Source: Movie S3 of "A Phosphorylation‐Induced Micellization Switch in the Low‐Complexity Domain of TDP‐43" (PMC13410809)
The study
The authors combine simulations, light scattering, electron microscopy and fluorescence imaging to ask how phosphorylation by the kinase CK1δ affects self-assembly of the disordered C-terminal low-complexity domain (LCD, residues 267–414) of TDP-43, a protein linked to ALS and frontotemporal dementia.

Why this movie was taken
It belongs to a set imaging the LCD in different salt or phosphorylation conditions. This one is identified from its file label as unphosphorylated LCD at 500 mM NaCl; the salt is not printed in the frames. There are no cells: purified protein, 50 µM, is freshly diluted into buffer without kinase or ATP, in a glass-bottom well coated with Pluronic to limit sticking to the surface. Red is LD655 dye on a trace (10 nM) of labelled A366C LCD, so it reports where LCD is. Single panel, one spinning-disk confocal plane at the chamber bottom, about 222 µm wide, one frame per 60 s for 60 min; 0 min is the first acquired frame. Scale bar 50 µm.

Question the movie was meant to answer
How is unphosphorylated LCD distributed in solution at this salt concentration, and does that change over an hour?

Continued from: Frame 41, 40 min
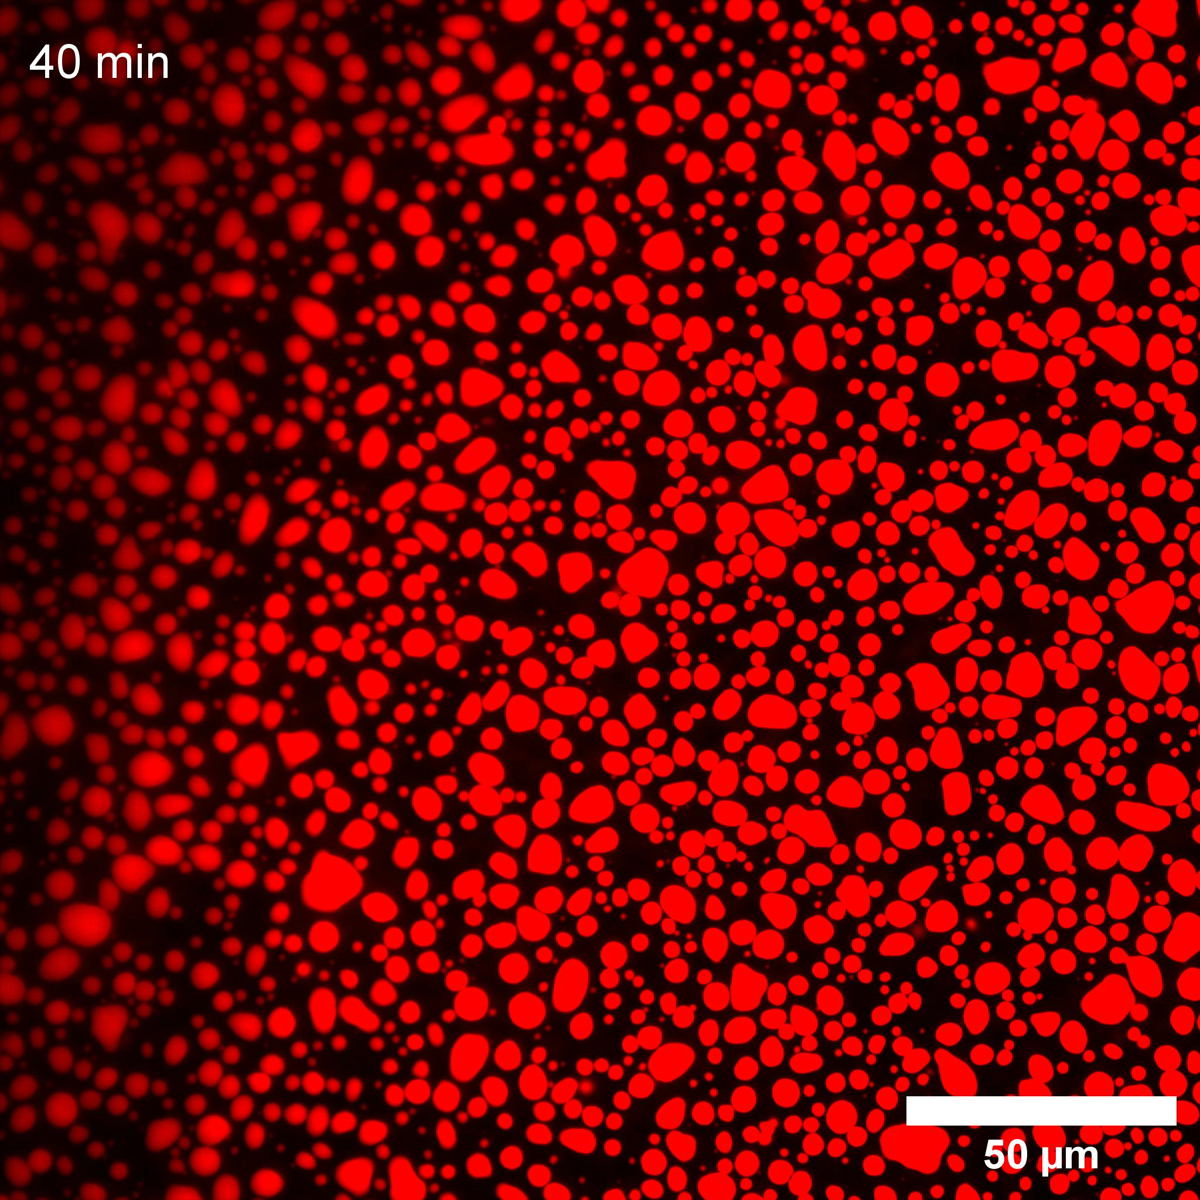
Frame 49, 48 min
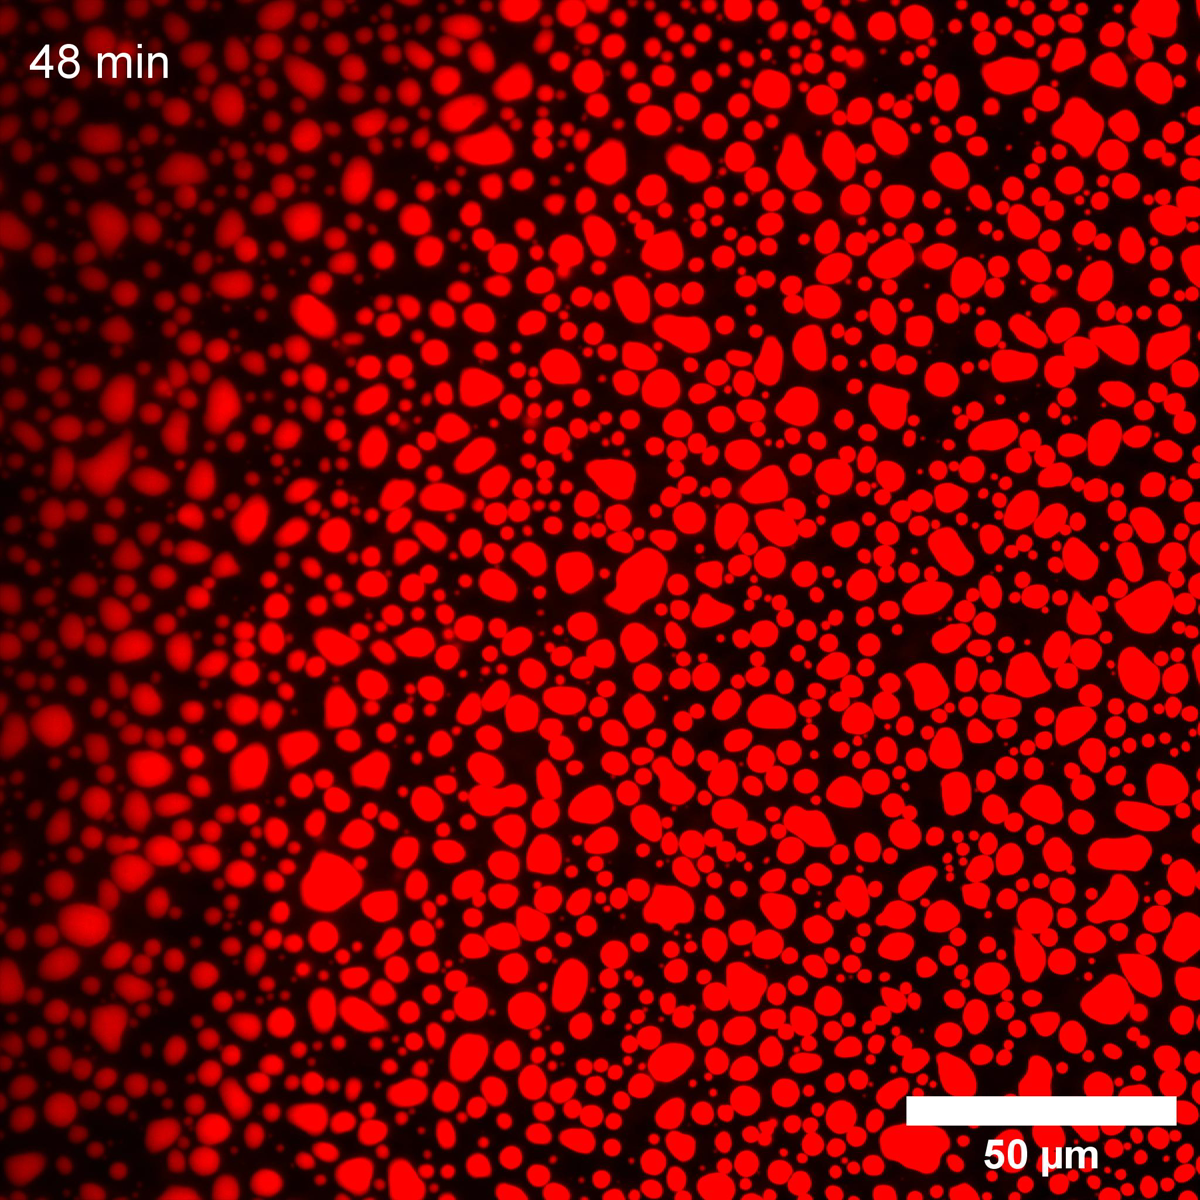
The settled LCD goes on fusing while the rain of new droplets thins to one or two a minute on open floor. Arrivals still set off some mergers. A soft-edged droplet that reaches the large angular body at 40 min settles against it by 41 min, remains a separate oval for about four minutes, then joins it by 46 min, leaving a body about 14 µm long. Elsewhere soft condensate beside a pointed body at 44 min is taken up, and a lobed mass about 9 µm across results by 47–48 min. Other pairs fuse with no visible newcomer, so bridging by arrivals is only part of the story. The delay between contact and joining suggests that something, perhaps a thin film of liquid or the pinned edges, must give way before the condensate can flow together.

Once joined, the condensate still moves quickly: a touching pair at 41 min is a dumbbell at 42 min and a rod about 12 µm long by 43 min. The rod then keeps its shape to 48 min. Pinning remains the simpler explanation, though slower relaxation from aging cannot be excluded. Most other settled bodies hold their outlines, small droplets persist, and no fibrous network is visible.

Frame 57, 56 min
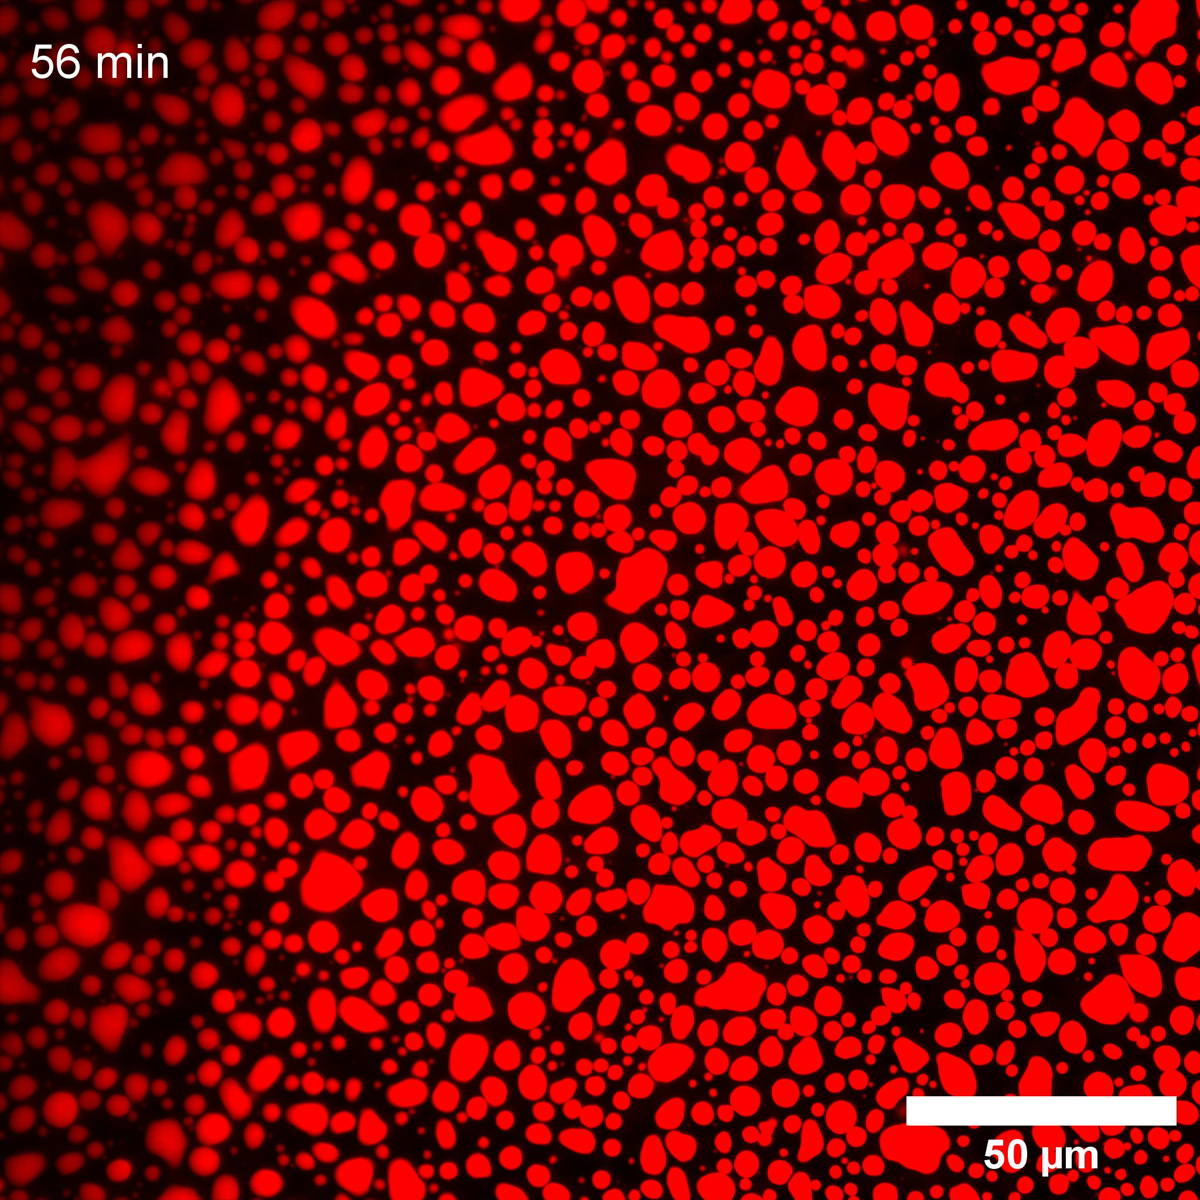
Unphosphorylated LCD can still coalesce almost an hour after the first frame, so its condensed phase has not set solid throughout. Fusion has slowed, however, with fewer than half as many lasting mergers per minute as in the previous 8 min, and arrivals on open floor are down to about one a minute. A compact angular body low in the crowded area joins its round neighbour between 49 and 50 min, making a blunt body about 11.5 µm across. A droplet at its end adds to it at 53 min, stretching it to about 14 µm at 54 min. A row of small droplets nearby, still separate at 53 min, is one elongated body by 55 min, and an oval near the field's edge joins the droplet above it between 55 and 56 min.

Rounding remains incomplete. The stretched body draws in to about 13 µm within two minutes but is still tapered at 56 min, so its edge retracts a little and then holds, as partial pinning would predict. A pear-shaped neighbour formed by 51–52 min keeps its point. Older bodies, including the large angular one and the long rod, hardly change. Surface pinning still fits, but shape alone cannot exclude stiffening in these older bodies. Small droplets persist between the large ones, and no fibrous network is visible.

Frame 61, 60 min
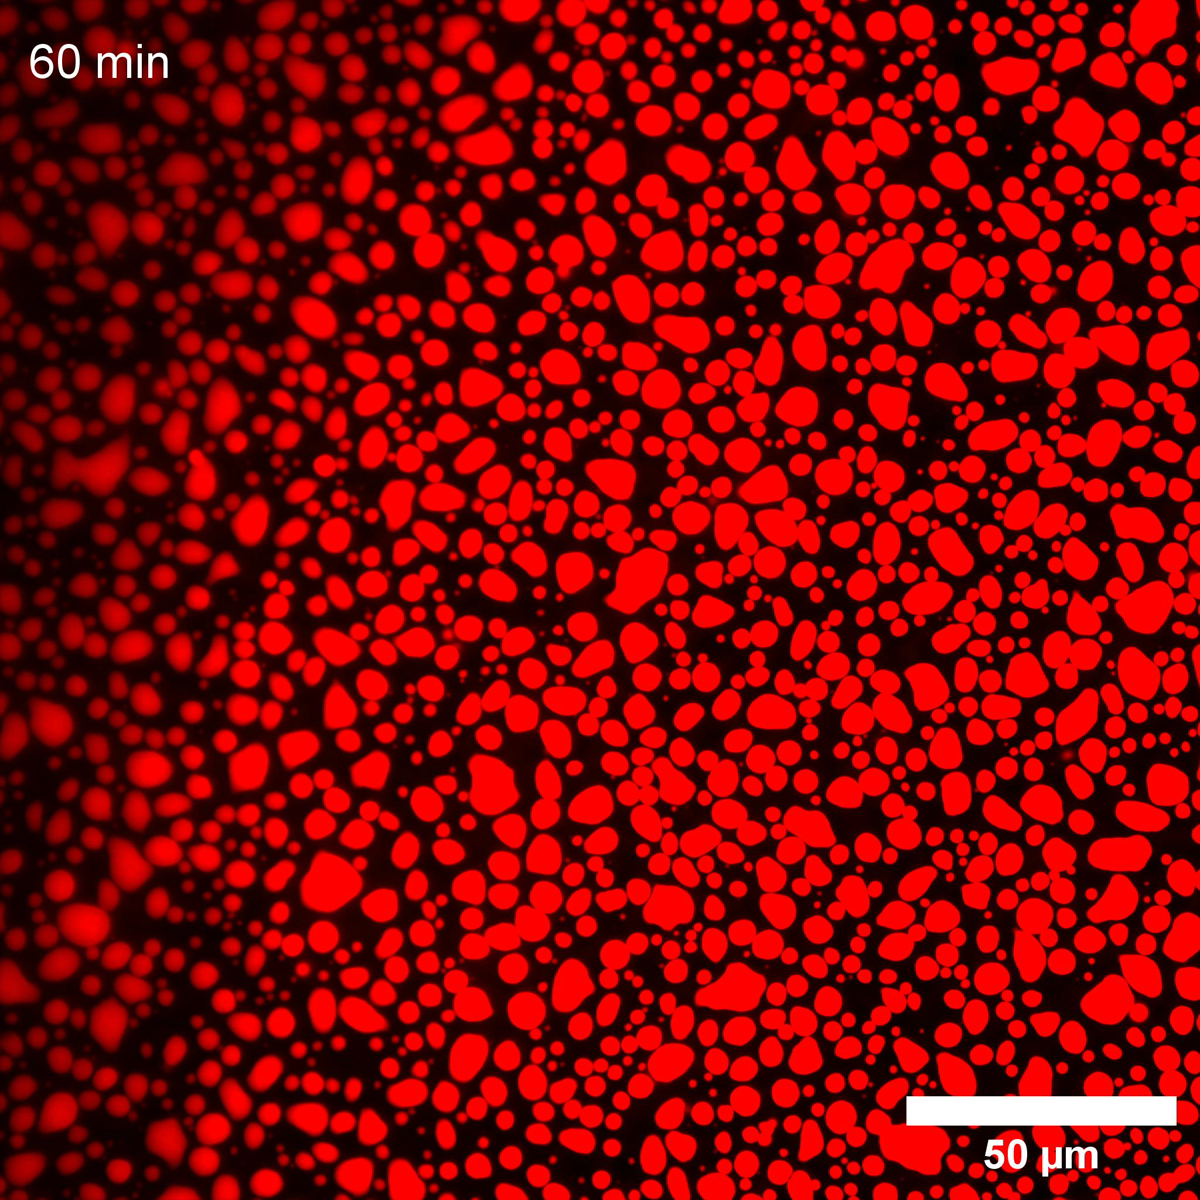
The LCD condensate still fuses in its last four minutes, so even after an hour in 500 mM salt at least part of it remains fluid. A short stack of small droplets becomes one rod by 57 min and keeps that form at 60 min, while a touching pair below the long-settled angular body joins into a smooth oval over 57–58 min. In the upper crowded area, soft-edged condensate appears between two droplets at 58 min, and all are one oval by 59 min, so condensate is still arriving from above, though rarely. Most settled bodies hold their outlines.

Over the hour, unphosphorylated LCD stays in discrete droplets that accumulate by settling and coarsen by fusion, ending fewer and larger than at their most numerous around 20–30 min, with no visible fibrous network. Incomplete rounding fits partial pinning on glass, but shape alone cannot measure internal mobility or exclude fibrils below resolution, and one bottom plane cannot show whether total condensed protein increased. Any effect of phosphorylation requires the companion movies.

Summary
The TDP-43 LCD is a disordered, weakly charged chain. In other work it condenses mainly through many weak hydrophobic contacts, and added salt promotes this in the unmodified protein, partly by screening its net positive charge (PMC10996529). The unphosphorylated protein had already separated into hundreds of round droplets by 0 min. By 16 min the chamber floor was several-fold more crowded, while many settled droplets kept their place and size, so most of the increase was probably condensate sinking from above. Settled droplets also brightened by about half early on without widening, for reasons the movie cannot settle. From about 20–30 min fusion overtook settling: separate bodies became fewer, by roughly 15–35% at 60 min depending on how they are outlined, and larger. Pairs joined and smoothed within a minute or two at 24–28, 35–36 and 57–58 min, so at least some condensate stayed fluid. Many merged bodies stopped as ovals, rods or rounded polygons, consistent with surface tension working against partial pinning on the glass; stiffening could contribute. Fusion slowed after 48 min and most outlines held. Small droplets persisted throughout, though far fewer, and no fibrous network became visible.

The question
At this file-labelled salt, unphosphorylated LCD is concentrated in discrete, dense droplets with little signal between them, from the first frame to the last. This type of assembly does not change over the hour, but the population does: droplets first crowd the chamber floor, then coalesce into fewer, larger and less round bodies that cover about half of the sharply focused area by 60 min. The movie answers distribution at the floor clearly, but distribution in solution only partly. One bottom plane cannot separate settling from further condensation, and droplet brightness cannot give concentration. In the companion movies, unphosphorylated LCD at 150 and 300 mM NaCl follows the same course of crowding and then coalescence, whereas phosphorylated LCD at 150 mM shows no droplets for the hour. There is no phosphorylated movie at 500 mM in this set.

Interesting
1. Droplets fuse fast once they start, yet merged bodies stay angular or rod-shaped; a rod about 12 µm long formed by 43 min is unchanged at 60 min. Pinning is likely (moderate confidence); a stiffening rim is possible. FRAP of young and old bodies, z-stacks and a different surface coating would separate these.

2. Small droplets survive beside large ones. Most that disappear do so by merging, and the survivors do not shrink, so exchange of LCD through the dilute phase is probably slow or its driving force small (moderate confidence). Other work reported ripening of much smaller LCD droplets in phosphate buffer (PMC8068378). Bleaching whole droplets to measure recovery from solution would test this.

3. New droplets on open floor fall from about 20 a minute at the start to about one a minute by the end, far more than the lost floor space explains, so the suspended supply is probably running down (moderate confidence). Fusion slows after 48 min as arrivals become scarce, and touching bodies can wait minutes before joining. Either arrivals help trigger fusion, or aging or pinning is slowing it (low confidence). Z-stacks, different liquid depths and timed measurements of dilute-phase protein would distinguish these.

